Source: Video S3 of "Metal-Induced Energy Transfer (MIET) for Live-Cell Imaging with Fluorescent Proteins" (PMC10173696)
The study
The authors test whether MIET, in which a thin gold film under the cells shortens fluorescence lifetime depending on distance, can map heights above the substrate in living cells labelled with fluorescent proteins. They use mammalian cells and the social amoeba Dictyostelium discoideum.

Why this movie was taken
It shows live Dictyostelium in the vegetative (fed, not starved or cAMP-pulsed) stage, for comparison with developed cells. The cAMP receptor cAR1 in the cell membrane carries GFP. Cells sit on silica-topped, gold-coated glass in phosphate buffer at room temperature. Single panel: colour gives height above the surface (yellow low, blue high, to about 75 nm), brightness gives fluorescence intensity. Confocal lifetime images were recorded at 20 Hz and analysed after binning four frames (5 Hz); the movie's own frame interval is not stated. Pixel size 150 nm; no clock or scale bar.

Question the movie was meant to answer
How is the height of the labelled membrane above the substrate distributed across a vegetative cell, and does it change over time?

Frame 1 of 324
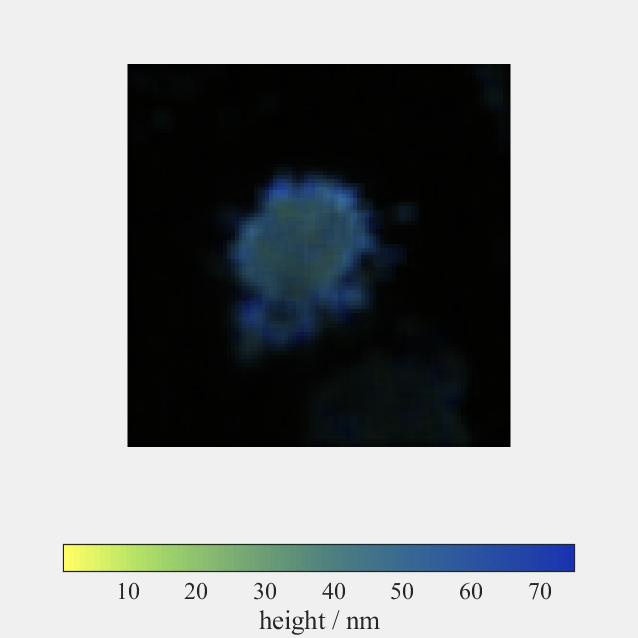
A vegetative Dictyostelium amoeba rests its ventral membrane on silica, and the height of that membrane reflects a balance between adhesion and the cortex beneath. In other work, fed cells hold on without focal adhesions, and cells lacking the membrane proteins SadA or SibA attach much less strongly, while loss of talin has a smaller effect in buffer (PMC4172474); actin polymerisation pushes out pseudopods and myosin II retracts them. cAR1 is normally induced by starvation, so in this fed cell the GFP-tagged receptor is probably driven by an introduced promoter. Here it serves mainly as a membrane marker, and gold quenching converts its lifetime into height. The experiment asks whether the membrane's distance from the substrate is uniform, and whether it changes as the cell moves.

At the start the cell is attached over a broad central area, where the membrane lies at roughly 42–50 nm. Its margin rises to about 50–65 nm, as expected where the membrane curves away from the surface, although signal from membrane higher up within the focal volume could add to this. Lobes on one side, some enclosing a dim gap, sit similarly high and are probably loosely attached protrusions or retracting edge. Faint isolated spots nearby may be filopodial contacts or membrane remnants. A neighbouring cell is much dimmer, perhaps from lower receptor expression. Direction of movement cannot yet be judged.

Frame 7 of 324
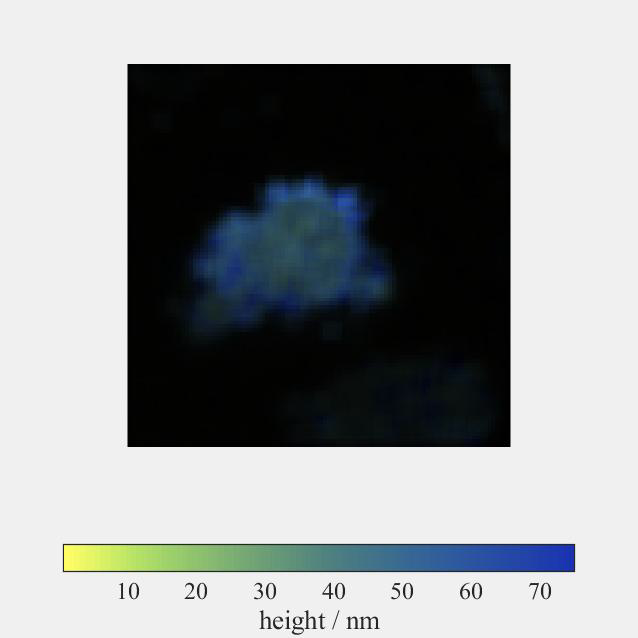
The cell is pushing out new membrane from one flank while its central attachment holds. The lobes on the side facing the dim neighbour were remodelled from one frame to the next, and extension then shifted to the flank turned away from that neighbour, where a broad protrusion merged with the cell body. These lobes were therefore mostly active protrusions, rather than retracting edge as I first allowed. Such rapid switching suggests short-lived bursts of actin polymerisation competing around the cortex, as in other unstimulated *Dictyostelium*. Rounded lobes that appear this abruptly could also be blebs, pressure-driven protrusions that this species makes, notably when confined (PMC9037949); the early dim gap might instead have been a macropinocytic cup.

The new protrusion lies mostly at about 47–61 nm, against roughly 42–50 nm under the centre, so its membrane has probably arrived before settling into close adhesion. Because the opposite margin has hardly moved, this is extension over a stable contact, not yet migration. The faint spot beside the cell has disappeared, consistent with a transient filopodial contact. The neighbour is also changing shape, becoming more elongated.

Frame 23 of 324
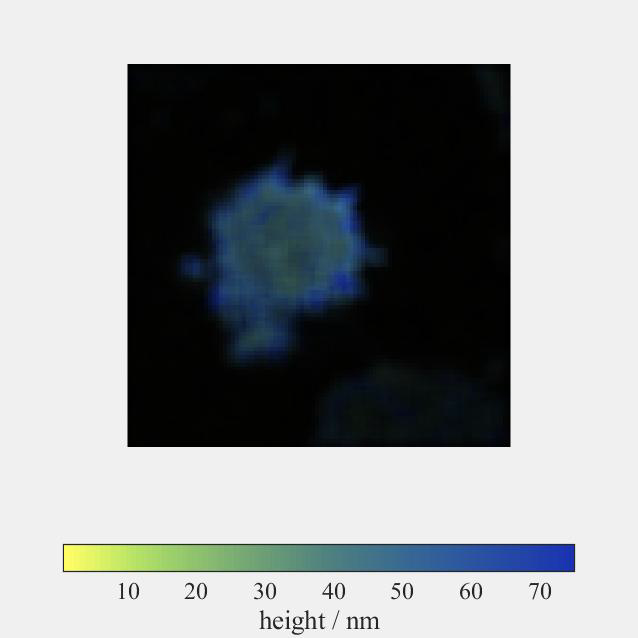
The cell is testing the substrate with a succession of short-lived protrusions while its central contact stays put at about 42–50 nm. The broad protrusion seen earlier was soon largely withdrawn, so it was not settling into lasting adhesion. Lobes then came and went on the same flank, ending in a tapered extension that pulled back and left an isolated spot near its former tip, probably a lingering contact or the end of a thin retraction fibre.

Detached patches also appeared briefly toward the neighbour. They may be feet touching down ahead of the body, joined to it by membrane too high for the focal volume to capture. The current foot on that side is mostly near 55 nm, with only its lowest part at about 45 nm, so just a small area approaches the height of the main contact, and it may not persist. Local actin bursts opposed by cortical contraction probably drive this cycling. The far margin keeps its small projections in place, so there is still no sustained migration. The neighbour's nearer end has withdrawn.

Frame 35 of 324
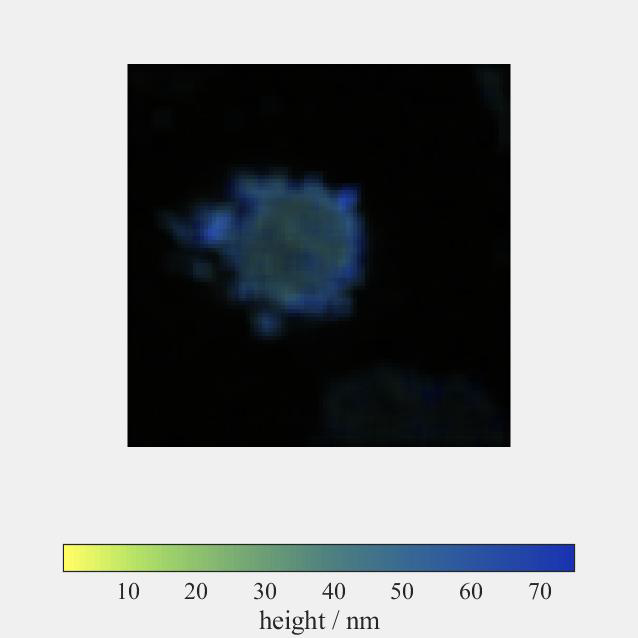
The cell keeps its central contact at about 42–50 nm while protrusions continue to appear and collapse around it. The foot that dipped to about 45 nm was withdrawn within a few frames, so a brief close approach did not secure it; probably its actin-linked adhesions never matured before the cortex contracted.

Short lobes then appeared on several sides, and a thin process briefly bridged to the neighbour before vanishing. Either cell could have made it, probably as a filopodium, and no lasting cell–cell adhesion followed. Activity next concentrated on the flank away from the neighbour, where fingers and curved strips bordered dim gaps. These could be macropinocytic cup rims or membrane lifted beyond the detection range between contacts. They have given way to one tapered lobe at roughly 55–65 nm, with isolated spots nearby.

The contact is now slightly narrower on this active flank, while the opposite edge holds, though its side projection has withdrawn. Protrusion remains uncoupled from migration.

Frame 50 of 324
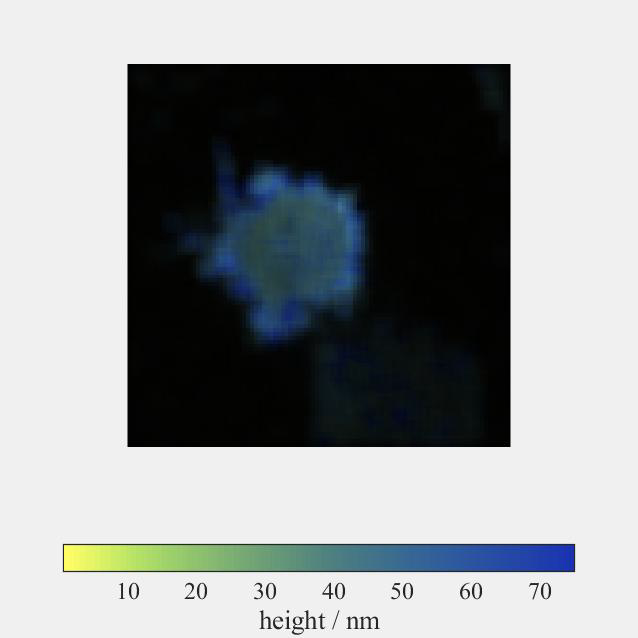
The neighbour is now the cell making net progress. Its near margin bulged and then advanced in one direction until it almost reached the brighter amoeba, and its visible footprint grew by more than half, probably through sustained actin-driven extension with adhesion. Whether its rear is following cannot be judged, because part of it lies out of view.

The brighter cell still cycles protrusions around a contact at about 40–50 nm. It withdrew most of its lobes and briefly became rounder, and its contact widened again on the active flank, so the narrowing I noted earlier was temporary. Short projections then returned around the margin. A pointed one toward the neighbour lasted only briefly. There is now a broad lobe beside the neighbour at about 55–65 nm and a long, thin process, probably a filopodium, on the far side. Activity on both sides gives no clear sign that the approach directs it.

A small dim spot opened near the middle of the contact for only a few frames and closed again. It read about 41 nm, no higher than its surroundings, so it was probably membrane briefly poor in labelled receptor, or membrane being exchanged there, rather than a lifted patch.

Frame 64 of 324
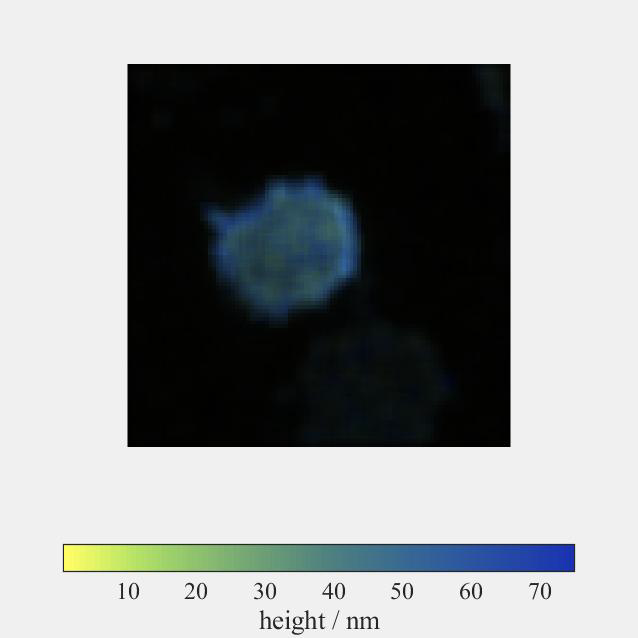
The brighter amoeba has gone through another burst of protrusion and then drawn in almost all of it, leaving a compact, nearly round footprint. Lobes on the flank away from its fixed edge first spread and partly joined into a ragged sheet at about 50–65 nm. One projection reached toward the neighbour's margin before it too was lost. Withdrawal then proceeded over several frames, probably as actin polymerisation subsided and cortical tension pulled the membrane in; only a thin spike remains, either a filopodium or a retraction fibre.

Not everything was lost: the contact now reaches slightly farther into the flank that had been protruding, suggesting that membrane nearest the body settled into adhesion. Its interior lies mostly at about 42–49 nm; fine patches change between frames and could be lifetime noise. The remaining margin has also come down, to about 51 nm, as the high lobes were removed.

The neighbour spread sideways, then narrowed as both flanks withdrew. Its advance has stalled short of lasting contact, so the directed progress I described was not sustained.

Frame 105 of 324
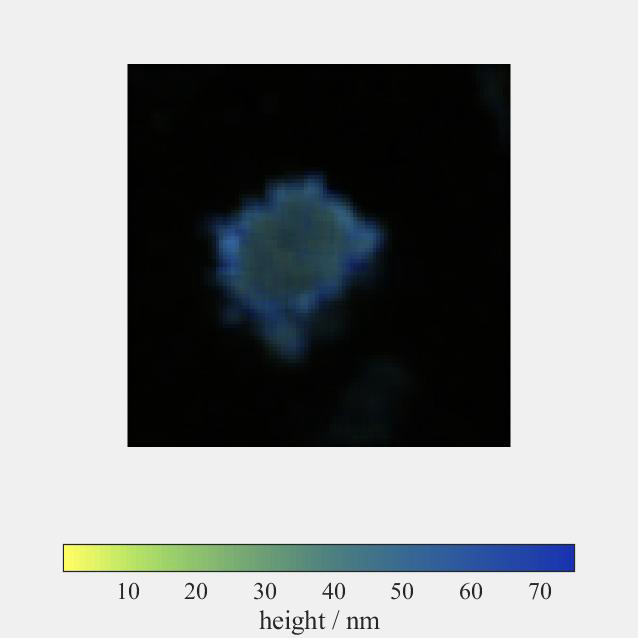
The neighbour has given up the ground it gained: its near end pulled back and its footprint shrank to less than half over many frames, probably as adhesions released under cortical contraction. It has since edged forward only slightly. A slender projection crossed the gap early on but broke into an isolated spot and was lost as the cells separated, so again no lasting cell–cell adhesion formed.

The brighter amoeba stayed compact through this retreat and then resumed protruding. A long, thin process came and went on its outer flank. Lobes at about 50–60 nm then appeared on the side facing the gap and on the recently smooth margin, so actin bursts are not confined to one flank.

Its central contact still lies at about 41–49 nm but is smaller, inside a wider raised rim. The gain in adhesion I described was therefore probably temporary, with peripheral membrane peeling up. The centre is slightly dimmer relative to the rim without having moved closer, so stronger gold quenching is an unlikely cause; bleaching or fewer receptors there fits better. Faint dim spots also opened twice within the contact, each for only a few frames and at about the height of their surroundings or slightly below.

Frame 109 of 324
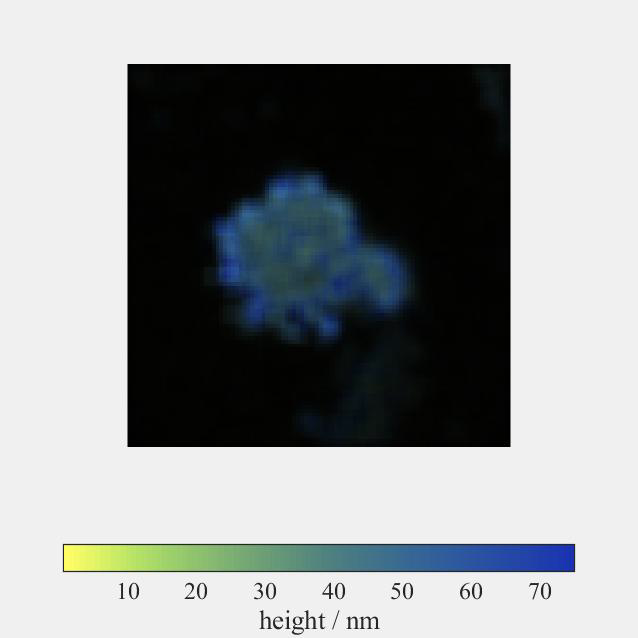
The brighter amoeba is redirecting its protrusion around the margin, and a new pseudopod is partly settling toward the surface ahead of the body. As the tapered lobe facing the gap and a side projection withdrew, lobes formed successively farther around the flank between them. The last swelled within a couple of frames into a broad, rounded protrusion. This sequence suggests actin assembly spreading laterally along the cortex, although separate neighbouring bursts, or a pressure-driven bleb, could look the same.

A faint patch lay beside the cell before the lobe filled in nearby, possibly membrane still above the detection range. The lobe was first mostly about 48–58 nm high; parts of it now reach roughly 42–45 nm, while most stays near 50 nm and its rim and neck reach the upper 50s. Patches of close approach under a generally raised lobe fit a first touch-down; stable adhesion is not shown.

The old lobe's flank has split into short fingers, while the main contact and opposite margin hold. The neighbour has re-extended its near end and put out a side projection, narrowing the gap without visible contact.

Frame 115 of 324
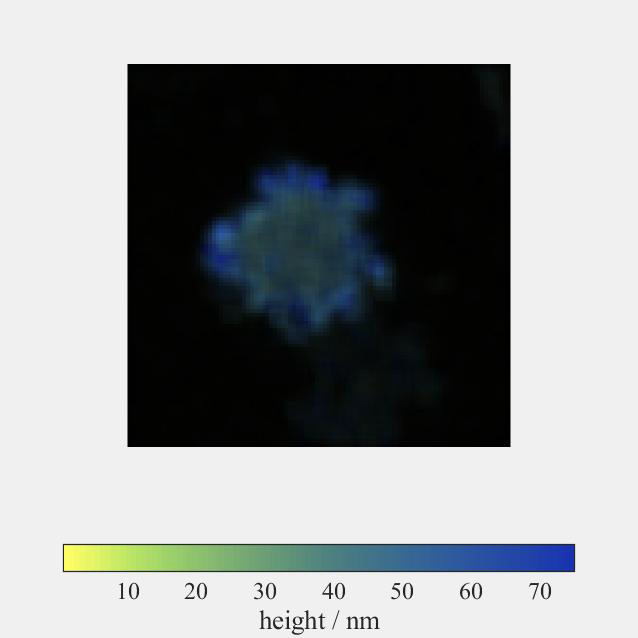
The amoeba has abandoned the pseudopod that seemed to be landing and shifted protrusion to other parts of its margin. The broad lobe first narrowed into a tapered extension, then left a forked tip at about 50–64 nm on a thin neck. The tip faded apart from the body and vanished, leaving short projections. The lobe's lowest patches were therefore a brief approach rather than a secured foothold. Cortical contraction probably pulled the body-side membrane back while the tip lingered on a weak contact or retraction fibre.

As it withdrew, a spike and a rounded lobe rose on the outer flank, and the previously steady opposite margin swelled. Competition for actin regulators or membrane could link loss to gain, but independent bursts would look similar. The central contact holds at about 41–49 nm inside a ring of lobes mostly at 50–65 nm.

The neighbour advanced and spread toward the vacated flank; the dim signal cannot establish whether the cells touched.

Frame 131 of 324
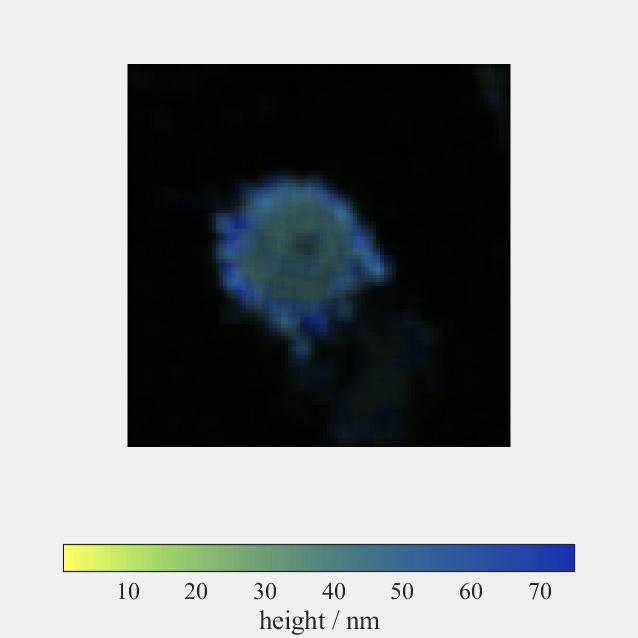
The amoeba is reorganising into a nearly circular contact with a raised collar, as large protrusions keep failing to become footholds. The outer-flank lobe and the swelling on the opposite margin subsided. Two lobes then rose on either side of the flank facing the neighbour, but were soon drawn back, and shorter projections followed elsewhere. One side projection changed shape yet stayed in place, so its contact may be longer-lived. The collar, mostly about 50–60 nm, now sharply surrounds a contact at about 40–48 nm, probably reflecting cortical tension rounding the margin while central adhesion holds.

A small dim spot has emerged near the contact's centre. It reads about 41 nm, no higher than the membrane around it, so lifting is not supported; it might be receptor-poor membrane or a site of exchange with an internal compartment. A contractile vacuole, which empties by fusing with the plasma membrane (PMC7262877), is one candidate; its persistence must be tested.

The neighbour withdrew a side extension and narrowed, then re-extended toward the amoeba as a thin process, probably a filopodium, appeared in the gap. Contact remains unproven.

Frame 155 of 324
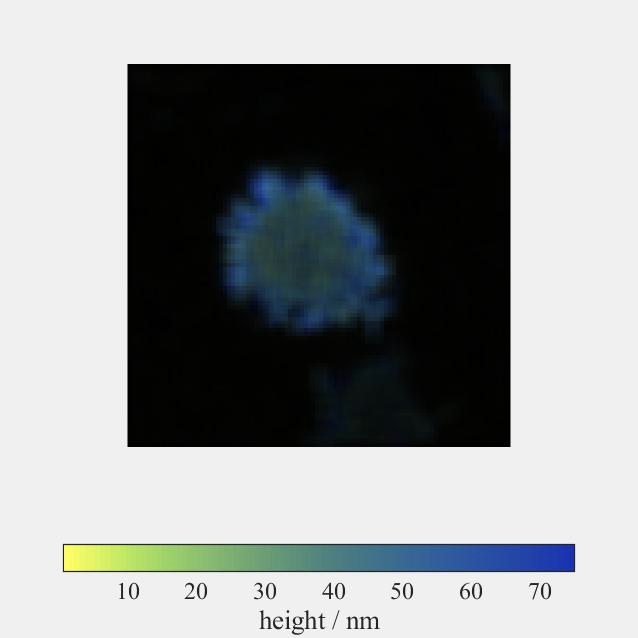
The amoeba again fails to convert a protrusion into a foothold, and its smooth collar is breaking into a crown of short lobes. A broad lobe grew toward the neighbour, mostly near 50 nm with its lowest part at about 42–45 nm, then narrowed to a finger and was withdrawn. A small detached patch near it was equally brief. Close approach without anchorage probably means its adhesions could not resist cortical contraction. The lobes now ringing the cell, mostly at 50–60 nm, suggest many small actin bursts rather than one dominant front. The projection site on one side keeps being reoccupied, supporting a longer-lived contact or a persistent actin focus.

The central dim spot lasted only about five frames and the contact closed over at about 40–48 nm. It never read higher than its surroundings, so a short-lived receptor-poor patch, such as freshly exchanged membrane, explains it better than lifting; contractile-vacuole discharge is possible but unproven.

The neighbour has pulled back its near end, reopening a clear gap with no visible tether, so any contact was not lasting.

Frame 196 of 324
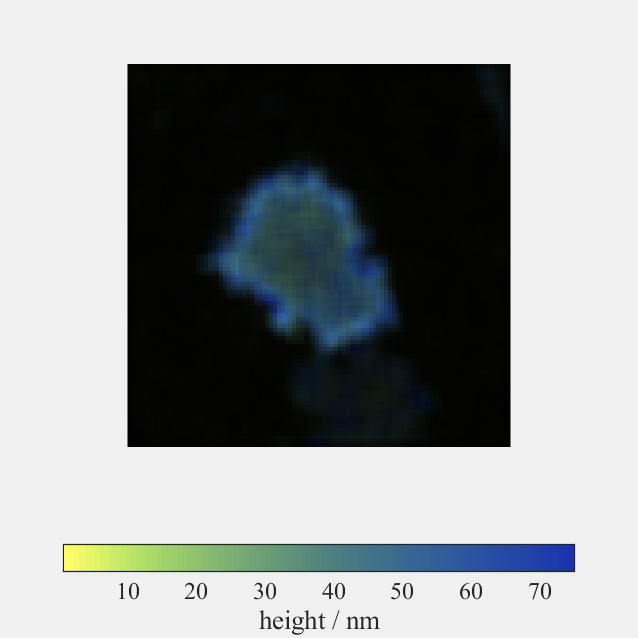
The amoeba is now extending its attachment toward the neighbour, with low membrane following the protrusion instead of staying behind in the central disc. A high lobe on the far flank was first withdrawn, leaving a rounded cell with short spikes. A tapered extension toward the neighbour and a thin process, probably a filopodium, then appeared and collapsed. The contact next spread beside the lost taper into a broad lobe, whose interior lies at about 46–52 nm, still higher than the 38–45 nm centre but continuous with it, inside a 50–60 nm rim.

This continuity suggests that actin-driven spreading is being coupled to adhesion, unlike the earlier lobes on narrow necks, though it must outlast the next contraction to count as a foothold. The repeatedly occupied side projection adjoins the new lobe, so a persistent actin focus there may have helped. The opposite margin has not retracted, so this is elongation rather than migration.

Before the lobe formed, a dim spot opened slightly off-centre within the contact, fell to about 60% of the surrounding brightness, and filled in again over roughly 20 frames. It read at or a little below the height around it, again fitting receptor-poor or newly exchanged membrane rather than lifting.

The neighbour has also spread toward the amoeba, nearly closing the gap; touching is not resolved.

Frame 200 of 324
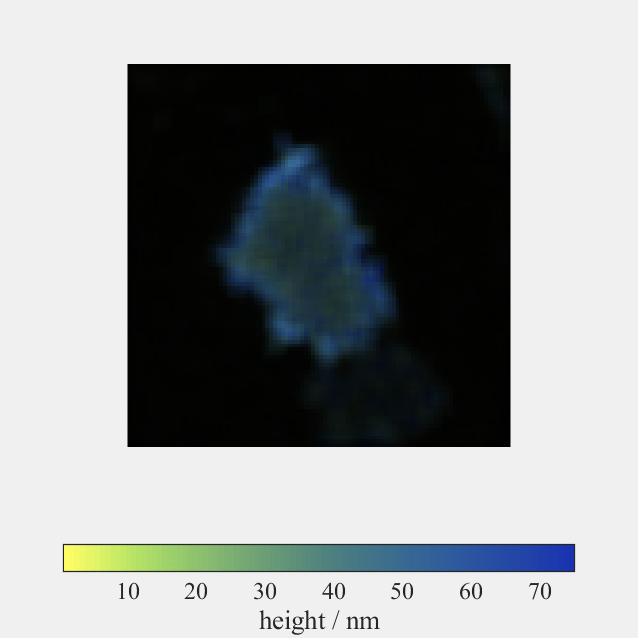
The amoeba is consolidating its new attachment toward the neighbour while starting a second protrusion at the opposite end, so it is stretching along one axis. The lobe that spread last time has held. Its inner part has come down to about 40–44 nm, close to the 41 nm of the central disc, so the two now form one elongated contact, although its outer part is still near 50 nm. This supports my suggestion that spreading is coupled to adhesion here, though the lobe has yet to face a strong contraction.

At the far end, the blunt margin steadily sharpened into a tapered cap at about 50–57 nm with a thin tip, while close-lying membrane has hardly followed it. Actin is probably pushing there ahead of adhesion. With both ends extending and neither withdrawing, no single front dominates and the cell is not migrating. The side projection has shortened slightly.

The neighbour has drawn in one flank and shifted sideways along the amoeba's edge, with no visible sign of adhesion between them.

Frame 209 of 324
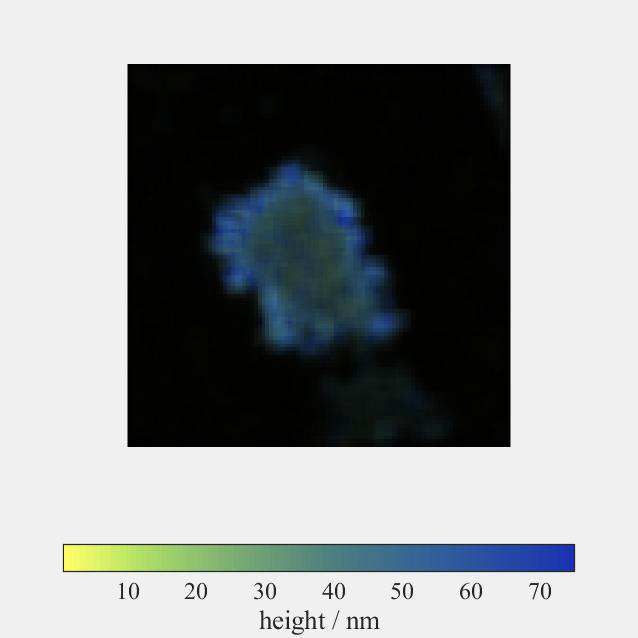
The amoeba has given up its push away from the neighbour and moved protrusion to its flank, while the attachment toward the neighbour largely holds. The tapered cap lost its thin tip and drew back over a few frames, as expected if actin pushed ahead of adhesion and cortical contraction then won, so the two-ended stretching I described was brief. As the cap shortened, one flank near that end swelled into a cluster of short lobes at about 50–65 nm. Actin assembly may have spread sideways along the cortex, though an independent burst would look similar.

The lobe toward the neighbour remains continuous with the central contact at about 40–45 nm, and it has settled a few nanometres lower than before. It has therefore outlasted a contraction at the opposite end, but its outer margin has been trimmed and the raised rim there has widened on one side, so its adhesion is probably weakening peripherally. A short finger has just emerged from its corner. The neighbour's near end has narrowed and drawn back, reopening the gap without a visible tether.

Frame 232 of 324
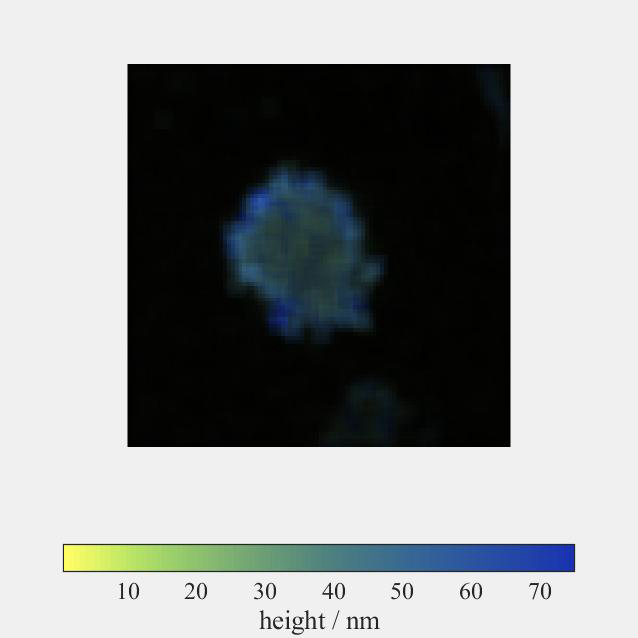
The amoeba is peeling off most of the attachment it had built toward its neighbour, so that foothold lasted longer than earlier ones but was not permanent. The lobe first narrowed and shortened. The close-lying membrane at about 38–45 nm then drew back into a nearly round central contact about a third smaller, leaving short lobes at about 48–57 nm. The cluster on the other flank shrank over the same period, which suggests a general rise in cortical tension or fall in actin assembly, with adhesions releasing from the edge inward. My suggestion that spreading was coupled to adhesion still fits, but the coupling was reversible.

The strip between the remaining lobes varies at about 46–51 nm from frame to frame without a steady fall, so re-spreading has not begun. The side projection persists on a thin neck, again favouring a longer-lived contact or actin focus.

The neighbour has narrowed and withdrawn, widening the gap without a visible tether. Its remaining near end has gained a faint rim around a dimmer middle, possibly a cup or locally lifted membrane, though its signal is weak.

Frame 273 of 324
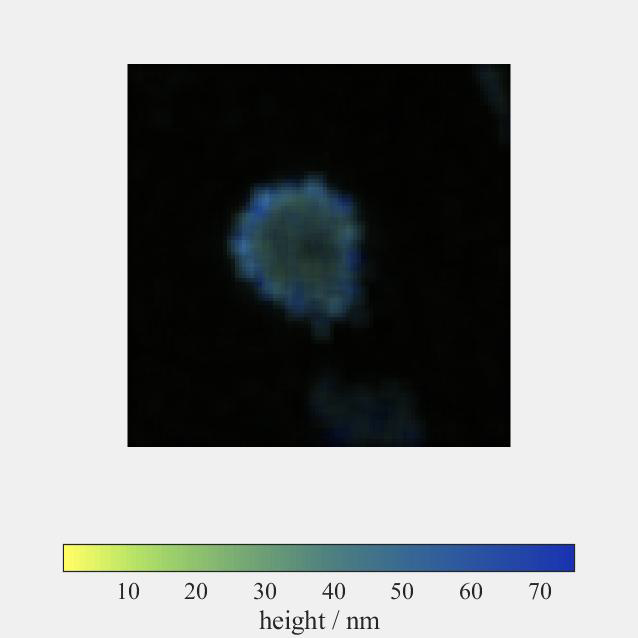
The amoeba is completing its retreat into a compact, nearly round contact, apparently because cortical contraction is outweighing local actin bursts. The short lobes left toward the neighbour thinned into fingers and were drawn in over many frames, leaving one faint stub. The long-lived side projection thinned, dimmed and has now disappeared, so whatever contact or actin focus maintained it was durable but not permanent.

A raised collar at about 46–55 nm again surrounds membrane at about 36–43 nm. Within that contact, a dim patch has emerged slightly off-centre, close to where the earlier off-centre spot opened, and has deepened gradually to about two thirds of the surrounding brightness, lasting longer than any before it. It reads about 37–38 nm, a few nanometres below its surroundings. That small extra approach would probably not dim it so much by quenching alone, so locally sparse receptor is more likely than lifting, though low signal makes its height uncertain.

The neighbour has spread sideways and raised one corner toward the amoeba, losing its apparent rim and dim middle, so that possible cup was transient. A clear gap remains.

